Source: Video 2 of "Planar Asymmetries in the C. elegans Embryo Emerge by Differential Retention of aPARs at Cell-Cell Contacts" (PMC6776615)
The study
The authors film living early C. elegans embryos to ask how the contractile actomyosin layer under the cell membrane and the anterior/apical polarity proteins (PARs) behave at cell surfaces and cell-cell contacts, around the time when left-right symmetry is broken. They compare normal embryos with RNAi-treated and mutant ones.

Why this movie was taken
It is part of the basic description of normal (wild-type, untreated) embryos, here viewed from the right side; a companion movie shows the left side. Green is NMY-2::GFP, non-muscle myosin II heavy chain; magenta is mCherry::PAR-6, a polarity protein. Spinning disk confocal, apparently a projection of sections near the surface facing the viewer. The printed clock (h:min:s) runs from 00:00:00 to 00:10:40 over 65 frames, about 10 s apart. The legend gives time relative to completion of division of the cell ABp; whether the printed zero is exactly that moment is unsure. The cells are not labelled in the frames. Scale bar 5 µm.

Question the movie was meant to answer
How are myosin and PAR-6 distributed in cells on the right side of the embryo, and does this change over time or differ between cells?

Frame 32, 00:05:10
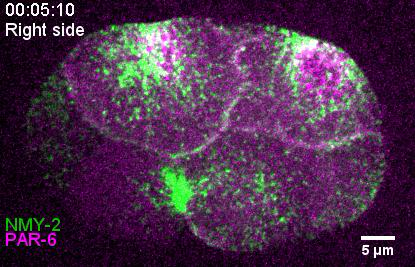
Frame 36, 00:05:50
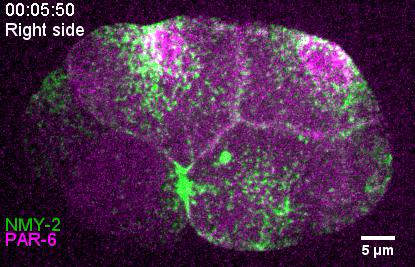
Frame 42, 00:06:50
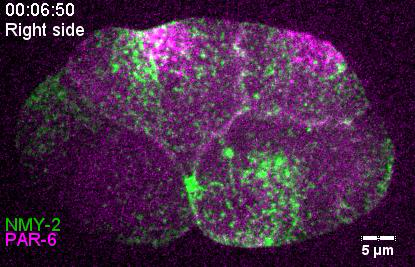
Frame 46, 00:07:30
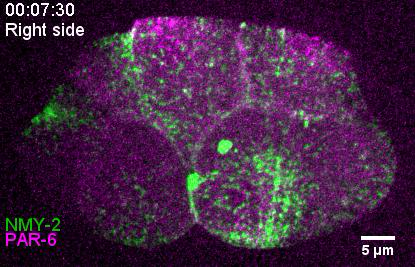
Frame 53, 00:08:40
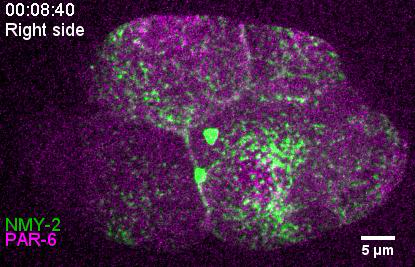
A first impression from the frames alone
A recurrent myosin strand links the cytokinetic remnant to the forming MS cap and swings with it. Streaks run from the ring remnant into MS at 5:40 and a strand is clear at 6:20. It breaks and re-forms (7:00, 7:30, 8:10) and is strong at 8:50 to 9:20. Its direction changes from roughly anterior to dorsal-anterior as the myosin arc moves dorsally, while the remnant barely shifts. No matching strand is seen in E. The remnant may be a mechanical anchor or myosin-nucleating site that orients cortical flow in the new cell (inference). Passive alignment of foci between a fixed point and a contracting patch would look similar.

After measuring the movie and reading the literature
Faint myosin strand from division remnant into MS
In one filmed embryo, after the EMS cell divides, a thin flickering line of myosin runs from the leftover division ring into the front daughter (MS) and turns by about 40 degrees, but the ring and cell contact also move and nothing shows that the ring steers the cell's surface flow.

The tests the idea needs, cutting the strand, ablating the remnant, fast imaging and several embryos, cannot be run on these files. What follows rests on one measured embryo.

When EMS divides, its contractile ring shrinks to a bright myosin knot on the contact between E and MS. The first reader saw a strand running from the knot into MS and swinging with the myosin cap.

The strand is there, but it flickers. In frames 33-38 spikes radiate from the ring into both E and MS. Later a single line remains on the MS side, strong in 8 of 21 frames and near chance in 4. Followed as one continuous angle it beats every shuffle of frame order or angle, and 98.6% of 280 other points inside MS. It carries no extra PAR-6, although the same measurement finds PAR-6 at two real cell contacts, so it does not look like a cell boundary. PAR-6 is not a general membrane marker, so a fold is not excluded. On E the line reaches the strong level in 0 of 21 frames, but E is too dim for that to mean much.

The account of its motion needs correcting. The strand turns by about 39 degrees. The perpendicular to the contact turns about 20 in the same period, leaving about 19. The remnant is not still: it moves about 3 um. Seen from it, the myosin field goes slightly ventral, not dorsal. The strand does not track the PAR-6 cap; by eye it skirts the cap's dorsal-posterior edge into the dorsal arm of the crescent. I first took the contact's rotation as an explanation, but once the shared time trend is removed the two angles do not correlate (0.06).

The simplest reading is that cortex still attached to the remnant is drawn into a thin line while MS gathers myosin into the crescent the paper reports. That is inference. A structure for taking up the remnant is a live rival, since early remnants are inherited in a fixed pattern and actin gathers around one before uptake. Nothing shows that the remnant nucleates myosin or steers flow.

None of the four other movies viewed can test it. A second embryo in Fig S1E has a faint line at 400 s and none clear at 500 s. Fig S1D apparently prints this movie without comment on the strand; Figs 1-3 do not show it. The nearest papers opened do not describe it in the passages read, but Singh and Pohl 2014 could not be read. A small, real observation; its meaning is untested.

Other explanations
(1) Remnant as mechanical anchor or myosin-nucleating site that orients MS flow: about 8%. For: the strand ends at the remnant and re-forms there. Against: field centroid and PAR-6 peak do not follow the strand; the strand drops to near chance (4 of 21 frames) while the crescent persists. Needed tests (ablation, fast imaging, several embryos) cannot be run here.
(2) Actin-rich cup or early uptake structure on the MS side: about 17%. For: midbody remnants are reproducibly inherited and MS accumulates four; actin gathers around the P0 midbody before uptake. Against: the strand is several um long and the remnant stays on the contact to the end. No actin or membrane marker.
(3) Membrane fold or edge of an overlying cell: about 10%. Against: no PAR-6 increase, though the same measure finds it at 2 of 2 contacts. PAR-6 is not a general membrane marker, so not excluded.
(4) Chance alignment of foci: about 10%. Against: shuffles and most spatial null centres. For: 1.4% of MS centres do as well, and one embryo was measured.

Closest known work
Nearest opened: PMC6776615 itself (passages and figures): MS myosin crescent from centripetal flow, Fig S1D. PMC8484649, Caroti et al. 2021 (passages): cortical flow in EMS division and higher actin and myosin in MS than E; same cells and stage, no remnant strand in the passages read. PMC6983721 (passages): NMY-2 marks midbody remnants, stereotyped inheritance, MS accumulates four; no strand. PMC5087666 (passages): actin gathers around the P0 midbody before uptake. PMC3583717 (passages): gastrulation flows; no remnant strand found. Left as new: only the description of one intermittent myosin line from the EMS remnant to the MS crescent, and its turn, in one embryo. Not read: PMC3916897 (Ou et al. 2014, unavailable; title says remnant distribution is dispensable for development) and Singh and Pohl 2014 (cited in a check, not found), the most likely place for a prior report.

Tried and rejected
Contact rotation as the driver of the swing: raw correlation 0.88, but 0.06 once detrended, so dropped as support. Strand pointing at the PAR-6 peak or following the dorsal field limit: no correlation. First spatial null was contaminated by bright objects (11% as high) and was rebuilt. Tether from the ABp midbody into ABpl in Videos 1 and 5: lines mostly follow cell contacts, ambiguous, not counted. Video 3 (gsk-3 RNAi) does not show the MS surface suitably. Flow direction along the strand: not attempted, sampling too slow. My first draft said z >3 in 11 frames and called frames 48-51 all chance; the recount is 8 of 21, and frame 50 has z 2.3.

